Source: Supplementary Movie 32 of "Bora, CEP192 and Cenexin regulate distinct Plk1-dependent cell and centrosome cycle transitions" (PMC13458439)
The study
The authors deplete or inhibit the kinase Plk1, its upstream kinase Aurora A, or proteins that help activate Plk1 (Bora, Cep192, Cenexin) in human cells, and test what each does in the cell and centrosome cycles.

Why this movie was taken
It belongs to a pair comparing control and Cep192 siRNA in hTERT-RPE1 cells with endogenously tagged mRuby-PCNA, held in G1 with the Cdk4/6 inhibitor palbociclib and then released. From the order of the files this is probably the control siRNA movie, but its own description was not available. PCNA is a replication protein: its nuclear signal is low and diffuse in G1 and punctate at active replication forks in S phase. The methods also list SPY505-DNA (DNA) and SiR-tubulin (microtubules). Red is probably PCNA, green DNA and blue tubulin, but the colours are not stated. Single panel; the printed clock runs from 02:00 to 06:30 (apparently h:min), 28 frames, about 10 min apart. What time zero means is not stated. The scale bar is given as 5 µm for similar movies, but is unconfirmed here and looks short for these nuclei.

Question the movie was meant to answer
When, if at all, do cells start S phase during the recording, judged by their nuclear PCNA signal?

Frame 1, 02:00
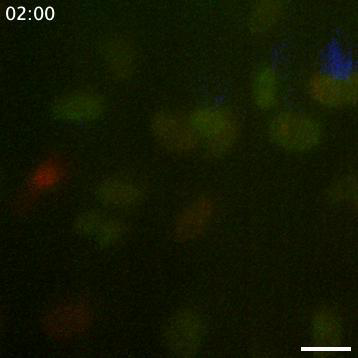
These are RPE1 cells, non-transformed human epithelial cells, probably treated with control siRNA and leaving a G1 block. Palbociclib inhibits Cdk4/6, so Rb stays underphosphorylated and holds back E2F. After washout, Cdk4/6 and then Cdk2 normally inactivate Rb, E2F raises S-phase proteins including PCNA, and origins fire. PCNA then encircles DNA as the polymerases' sliding clamp, gathering into replication foci. Cep192 is a centrosome scaffold that helps activate Aurora A and Plk1; the paired movies ask whether its loss alters S-phase entry, and this one probably sets normal timing.

Most cells now look G1-like: their nuclei carry faint, smooth probable PCNA, with the probable DNA signal equal or stronger. A few nuclei, such as those at lower left and centre, have relatively more PCNA, so the population may not be uniform. One nucleus at upper right contains a single faint spot, too little to call replication, and small foci could be lost in this soft, dim image. The brightest, compact PCNA-channel object at left lacks clear DNA signal and may be a dying cell or fragment. Probable tubulin is strong only beside one nucleus near the edge, perhaps a dense microtubule array or dye aggregate; no mitotic spindle is recognisable.

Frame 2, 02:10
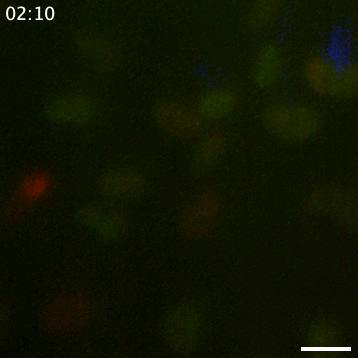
The cells are crawling while their replication state appears unchanged, as expected if most are still in G1. Near the centre, what looked like one nuclear mass has resolved into three overlapping nuclei: one with more probable DNA signal, one with relatively more PCNA, and a fainter one that slips away below them. All were already there as an overlapping group, so this is separation of migrating cells, not division; no condensed chromosomes preceded it. Nuclei elsewhere shift in differing directions by up to about half a nuclear length, which argues for motility over stage drift alone. RPE1 cells move by actin-driven protrusion and adhesion turnover, which G1 arrest does not itself stop.

The lone PCNA spot at upper right is not visible now, but this frame is softer and every nucleus is dimmer in both nuclear channels. The loss therefore cannot be read as a focus dissolving, nor does it show that the spot was noise. No nucleus gains PCNA convincingly. The strong tubulin patch travels with its neighbouring nucleus, favouring a cell-associated structure.

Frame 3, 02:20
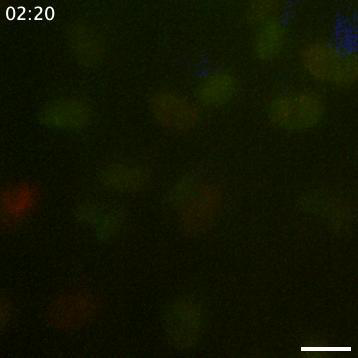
The cells are still migrating, with no convincing sign that any has begun replication. A faint nucleus near the centre has left its place, and a similarly faint, DNA-marked one now lies against the relatively PCNA-rich central nucleus. This is probably the same cell, having moved about a nuclear length, although focus loss and a different cell coming into view would look alike. Several upper nuclei shift the same way by different amounts while lower ones barely move, so crawling, perhaps with neighbours pulling on each other, fits better than uniform stage drift.

The upper-right nucleus carries two weak PCNA spots, one near its upper edge and one inside, which stand out above the texture of its smooth neighbours. A G1 nucleus should have none, so this cell may differ from the rest. Two spots are still too few to show replication, because PCNA aggregates or repair sites would look the same; foci at forks should persist and turn with the nucleus.

The bright PCNA-channel object has moved toward its earlier faint extension and become broader and dimmer. That weakens the fragment reading: it could be a motile cell, but carried debris remains possible.

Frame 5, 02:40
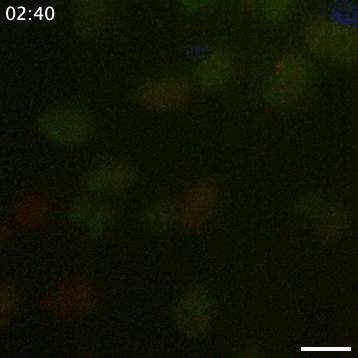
One cell now gives a better, still uncertain, hint of replication. The upper-right nucleus turns by roughly 50 degrees in 20 minutes as its cell crawls, and its two PCNA signals, a spot at the edge and a broader internal patch, turn with it. Noise would not do that, so they are probably nuclear structures. PCNA clamps clustered at forks could produce them, but early S phase usually shows many fine foci throughout the nucleus. So few coarse ones better match late S phase, described elsewhere as a few very large foci (PMC3447815), or a PCNA aggregate, and I would not time S-phase entry from this cell.

The other nuclei remain smooth and G1-like while moving. The faint DNA-marked nucleus beside the central PCNA-rich one separates from it again, so that contact was only a passing overlap. A small tubulin patch stays beside a top-central nucleus, consistent with perinuclear microtubules. At left, a PCNA-marked body now moves inward, although the bright object had been heading outward until 02:20. It has lost more than half of that object's signal and is as dim as other PCNA-rich nuclei, and a second, faint body sits at the edge. Either one cell reversed and dimmed, or a bright object passed out of view and left a separate nucleus behind.

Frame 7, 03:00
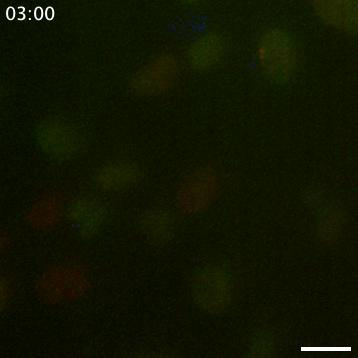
The upper-right cell still carries PCNA foci, now only at one side: the signal is one spot, then two in a short row, on the rim of the DNA-marked nucleus, while the internal patch has faded into smooth haze. A perinuclear aggregate or autofluorescent vesicle could sit there, and a faint tubulin speck nearby might even place it near the centrosome, but that is a guess. Late replication fits at least as well, because in late S phase PCNA moves to peripheral heterochromatin and forms a few very large foci (PMC3447815). A control RPE1 cell in the same study's Movie 7 likewise carries one large cluster at the nuclear rim through late S phase. That cell also has many smaller foci, which are missing here, so replication stays only possible.

The cells keep crawling: upper nuclei and the lowest central one advance in roughly the same direction, while a left-hand nucleus moves the opposite way. The left PCNA-marked body keeps a nuclear size and steady signal as it travels, so it is probably the nucleus of a living, PCNA-rich cell; whether it is the same thing as the earlier bright object is unclear. PCNA-rich nuclei stain weakly for DNA; since S phase adds DNA, that probably reflects dye uptake or focus. No nucleus clearly enters S phase.

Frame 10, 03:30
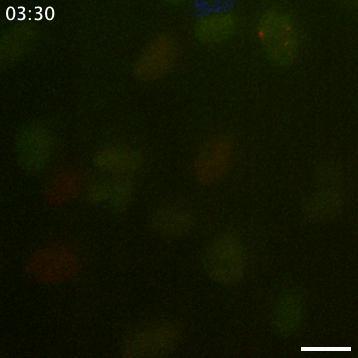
The upper-right cell now gives its best evidence yet for replication: its nucleus keeps the bright PCNA spot at one rim and, over the half hour, gains two or three smaller spots across the nucleus, which last through successive frames. Spots on opposite sides and inside the DNA-marked area fit PCNA clamps at forks better than a perinuclear aggregate. Few, coarse foci most resemble late S phase, when peripheral and other heterochromatin is copied, but a dim image could hide the many fine foci of early S. Nuclear PCNA aggregates also remain possible, so I would call this probable S phase without an entry time.

The other nuclei stay smooth, including the PCNA-rich ones, so abundant PCNA alone does not show active forks. Most nuclei shift the same way, perhaps partly stage drift, but one left-hand nucleus moves against them, so cells still crawl. The tubulin patch travels beside the top-central nucleus.

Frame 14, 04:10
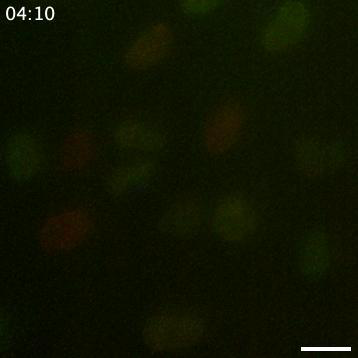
The upper-right cell loses its PCNA foci and probably finishes DNA replication: the spots are weak by 03:40, and from 03:50 its nucleus stays smooth. PCNA in its middle falls by about a quarter as the foci go, while its DNA signal and outline hold steady, so the nucleus has not simply left focus. A control RPE1 cell in the same study's Movie 7 does the same at the end of S phase, going from many foci to none within half an hour, as PCNA is unloaded from finished heterochromatin and spreads through the nucleus. Work with the same reporter in RPE1 also finds foci largest and brightest just before G2 (PMC5464964). Two things keep this only probable: the cell showed few foci, and its remaining PCNA is no higher than in some G1-like neighbours, so dispersed aggregates are possible. A cell just freed from a G1 block should spend hours in S phase, so it must have escaped the block or the clock does not start at release.

No other nucleus gains foci, so S-phase entry remains undetected. Most nuclei advance the same way by different amounts, while a DNA-rich one at left goes slightly against them, consistent with continued crawling. The strong tubulin patch leaves the field with its top-central nucleus.

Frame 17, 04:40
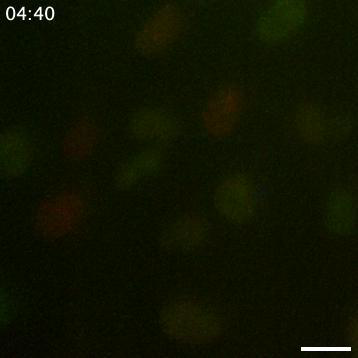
The cells keep crawling, and none visibly forms new replication foci. The upper-right nucleus stays smooth through every frame, so its earlier foci have now been absent for nearly an hour. That makes brief focal flicker a less likely reason for their loss and fits G2 after replication, though G1 after aggregates dispersed would look alike. Chromosome condensation later would favour G2.

The central and lower-left PCNA-rich nuclei have slowly gained PCNA, about half again since 02:20, while their DNA signal has hardly changed and PCNA in DNA-rich nuclei at left and right has not risen. So the gain belongs to these cells. E2F-driven PCNA accumulation late in G1 or in S phase probably explains it; in RPE1 cells with the same reporter, rising PCNA marks S-phase entry even where foci are not resolved (PMC5464964). The central nucleus has a speck at 04:30 and a brighter streak along one side at 04:40, but I would not call these foci at forks.

Two neighbours below the centre separate in opposite directions, and the DNA-rich cell at right travels about a nuclear length toward the edge, which is independent motility, not stage drift alone. Faint probable tubulin lies beside the nucleus just right of centre from 04:30, perhaps microtubules around its centrosome, though it is close to background.

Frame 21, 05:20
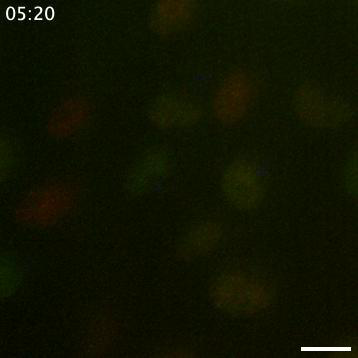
The lowest central cell becomes the next candidate to watch for S-phase entry. It crawls about a nuclear length up toward its neighbours, and from about 04:50 its nucleus gains PCNA, by roughly 30% at 05:20 against about 10% for DNA, with broad patches strongest toward opposite ends. E2F-driven PCNA synthesis and clamp loading could do this. A tilt or rise into focus should have brightened both signals alike, so it is a weaker explanation, but the patches change place between frames and are coarser than early-S foci, so I would not time entry yet.

The upper-right cell, smooth to the last, has crawled out of view by 05:20, so whether its earlier foci meant late S phase cannot now be tested by watching for condensation. A compact, bright object with DNA-channel and tubulin signal touches the top edge near it at 05:00 and is gone by 05:20, too cut off to call mitotic or dying.

The tubulin patch right of centre is again beside its moved nucleus, and others appear near two more, supporting perinuclear, perhaps centrosomal, microtubules. The lower-left and central PCNA-rich nuclei move apart. They hold their raised PCNA without lasting foci, although the lower-left one begins to look patchy.

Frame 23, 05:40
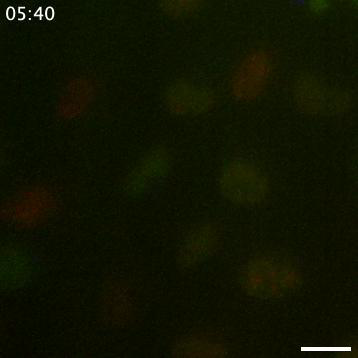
The lowest central cell now looks like the best candidate for active replication. Its nucleus carries patchy PCNA at 05:20 and 05:30, and by 05:40 the signal has gathered into three or four distinct spots spread across the DNA-marked area, with less PCNA between them. A simple rise in total PCNA would brighten the whole nucleus, so this redistribution fits clamps loading at clustered forks and makes S phase probable. The spots are few and coarse, as in mid-to-late S rather than entry, although blur could merge finer early foci. They have only just become sharp, so refocusing or aggregates remain possible.

The lower-left PCNA-rich nucleus is turning from smooth to mottled over the same 20 minutes, with brighter patches whose positions still vary, so it is a second, weaker candidate. The central PCNA-rich nucleus gets brighter in PCNA without clear foci. Other nuclei stay largely smooth; one upper-central nucleus has a single new speck, too little to count. Cells still crawl independently: the two left-hand PCNA-rich nuclei move in different directions. At the top edge, tubulin lies near a compact, DNA-bright object, so it may be a cell, but no spindle is visible.

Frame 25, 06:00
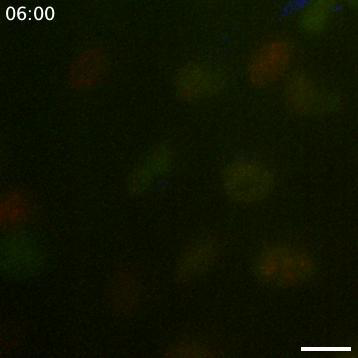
The lowest central cell now makes the strongest case in the movie for ongoing replication. Its coarse PCNA spots persist at 05:50 and 06:00, roughly keeping their left, middle and right arrangement while the nucleus travels up and outward. That makes noise or a one-frame refocus unlikely. In other cells, clusters of forks commonly last tens of minutes, because neighbouring replicons fire together while PCNA holds the polymerases on DNA. I would call this probable S phase, though stable aggregates remain possible. The foci are still few and coarse, giving no clear time of entry.

A second cell joins it: the lower-left PCNA-rich nucleus resolves into about four PCNA spots at 05:50, after half an hour of mottling, then is cut by the edge at 06:00. One clear frame makes S phase only possible to probable there. The central PCNA-rich nucleus now holds about twice its 02:20 PCNA with no matching gain in DNA signal, and shows brighter patches but no stable foci; it may be in early S phase, with foci too fine to resolve here.

The upper-central nucleus keeps a fading PCNA speck at the same lower edge for three frames, but one spot does not show S phase. At the top edge, a DNA-marked cell enters as a broad, smooth nucleus with tubulin on two sides, an interphase arrangement. Whether it is the compact object seen there at 05:00 is unknown, since nothing was visible there at 05:20 and 05:30.

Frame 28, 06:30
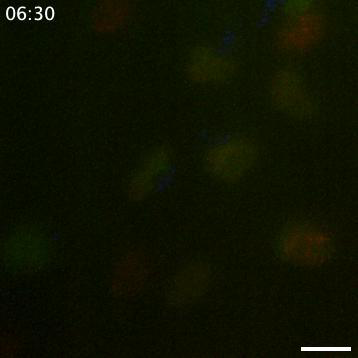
The lowest central cell, now at the lower right, continues what is probably DNA replication. Its PCNA foci have lasted about 50 minutes while the nucleus travels outward, and at 06:30 they are still coarse, with the strongest clusters now in the outer half. Nuclear PCNA has risen by about 70% since 04:40, against about 20% for DNA signal, so synthesis of PCNA as well as loading probably contributes. In other cells, clamps unload from finished replicons and load on neighbouring ones, so this shifting of bright clusters fits active forks better than stable aggregates, although turning or refocusing could contribute. The PCNA rise from about 04:50 and the change from smooth to focal by 05:40 are the closest thing here to S-phase entry, but unresolved fine foci could have come earlier.

The central PCNA-rich nucleus, now near the upper-right edge, stays at about double its early PCNA with changing bright patches, so it is a possible S-phase cell without an entry time. The nucleus right of centre is briefly patchy at 06:20, too short to count, and the upper-central nucleus loses its speck. Most other nuclei show no detectable S phase by the end.

Tubulin becomes clearer beside three nuclei, on the leading side of the two that are moving. This fits centrosomal microtubules ahead of the nucleus in crawling cells, though focus may contribute.

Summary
RPE1 cells held in G1 by Cdk4/6 inhibition normally resume cycling when Rb is inactivated, E2F raises replication proteins and origins fire. PCNA, the polymerases' sliding clamp, then gathers into foci. Over the 4.5 hours shown (02:00 to 06:30), most cells keep smooth nuclear probable PCNA, fitting G1, although G2 or early S would look similar. They keep crawling and pass one another, so motility does not depend on visible replication.

The cells are at different stages. The upper-right nucleus carries a few coarse PCNA foci that turn with it from 02:20, spread across it by 03:30 and are gone from 03:50 while its DNA signal holds, probably the end of S phase. The lowest central nucleus gains PCNA from about 04:50, turns patchy at 05:20 and focal by 05:40, and keeps its foci through 06:30, probably as clamps work at clustered forks. The lower-left nucleus becomes mottled and shows about four foci at 05:50 as it leaves. The central PCNA-rich nucleus doubles its PCNA without clear foci. Tubulin lies beside several nuclei, but I recognised no spindle, condensed chromosomes or division.

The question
Partly answered. One cell, the lowest central one, probably becomes visibly replicative between about 04:50 (PCNA rise) and 05:40 (distinct foci). Its coarse pattern could mean that S phase began earlier, with fine foci unresolved. The lower-left cell is a second, weaker candidate at 05:20 to 05:50, and the central one may be accumulating PCNA around entry; in RPE1 cells with this reporter a PCNA rise marks S-phase entry at low resolution (PMC5464964). The upper-right cell's foci (02:20 to 03:40) probably mark the end of S phase, not entry. Other cells show no detectable entry, though dim, blurred imaging could hide fine early-S foci, and several cells leave the field. Time zero and the siRNA are unconfirmed, so these clock times are not secure delays after release. This movie alone cannot show what Cep192 does.

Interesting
First, the lower-left and central nuclei, rich in PCNA but poor in DNA dye, gain PCNA by half to double over hours while their DNA signal hardly changes. In the study's Movie 33 (treatment unconfirmed), a similar PCNA-rich nucleus goes from smooth to focal and, over two hours later, smooth again. Such nuclei may therefore be entering or already in S phase, but why they take up little dye is unknown. Fixed DNA staining, chromatin-bound PCNA and EdU labelling would test this.

Second, the upper-right cell's foci vanish within about 20 minutes, as they do at the end of S phase in the study's control Movie 7. Finishing S phase after escaping the block, or a clock that does not start at release, is the likeliest explanation. The few foci and low remaining PCNA leave repair sites or aggregates possible. Tracking from before release, an EdU pulse, and RPA and damage-marker staining would separate these.

Third, tubulin patches lie on the leading side of two moving nuclei at 06:30. Centrosomal microtubules may help position the nucleus during crawling, but two cells make this tentative, and SiR-tubulin can itself stabilise microtubules. A centrin label, sharper imaging and tracking under control and Cep192 siRNA would test whether centrosomes lead and whether Cep192 matters.

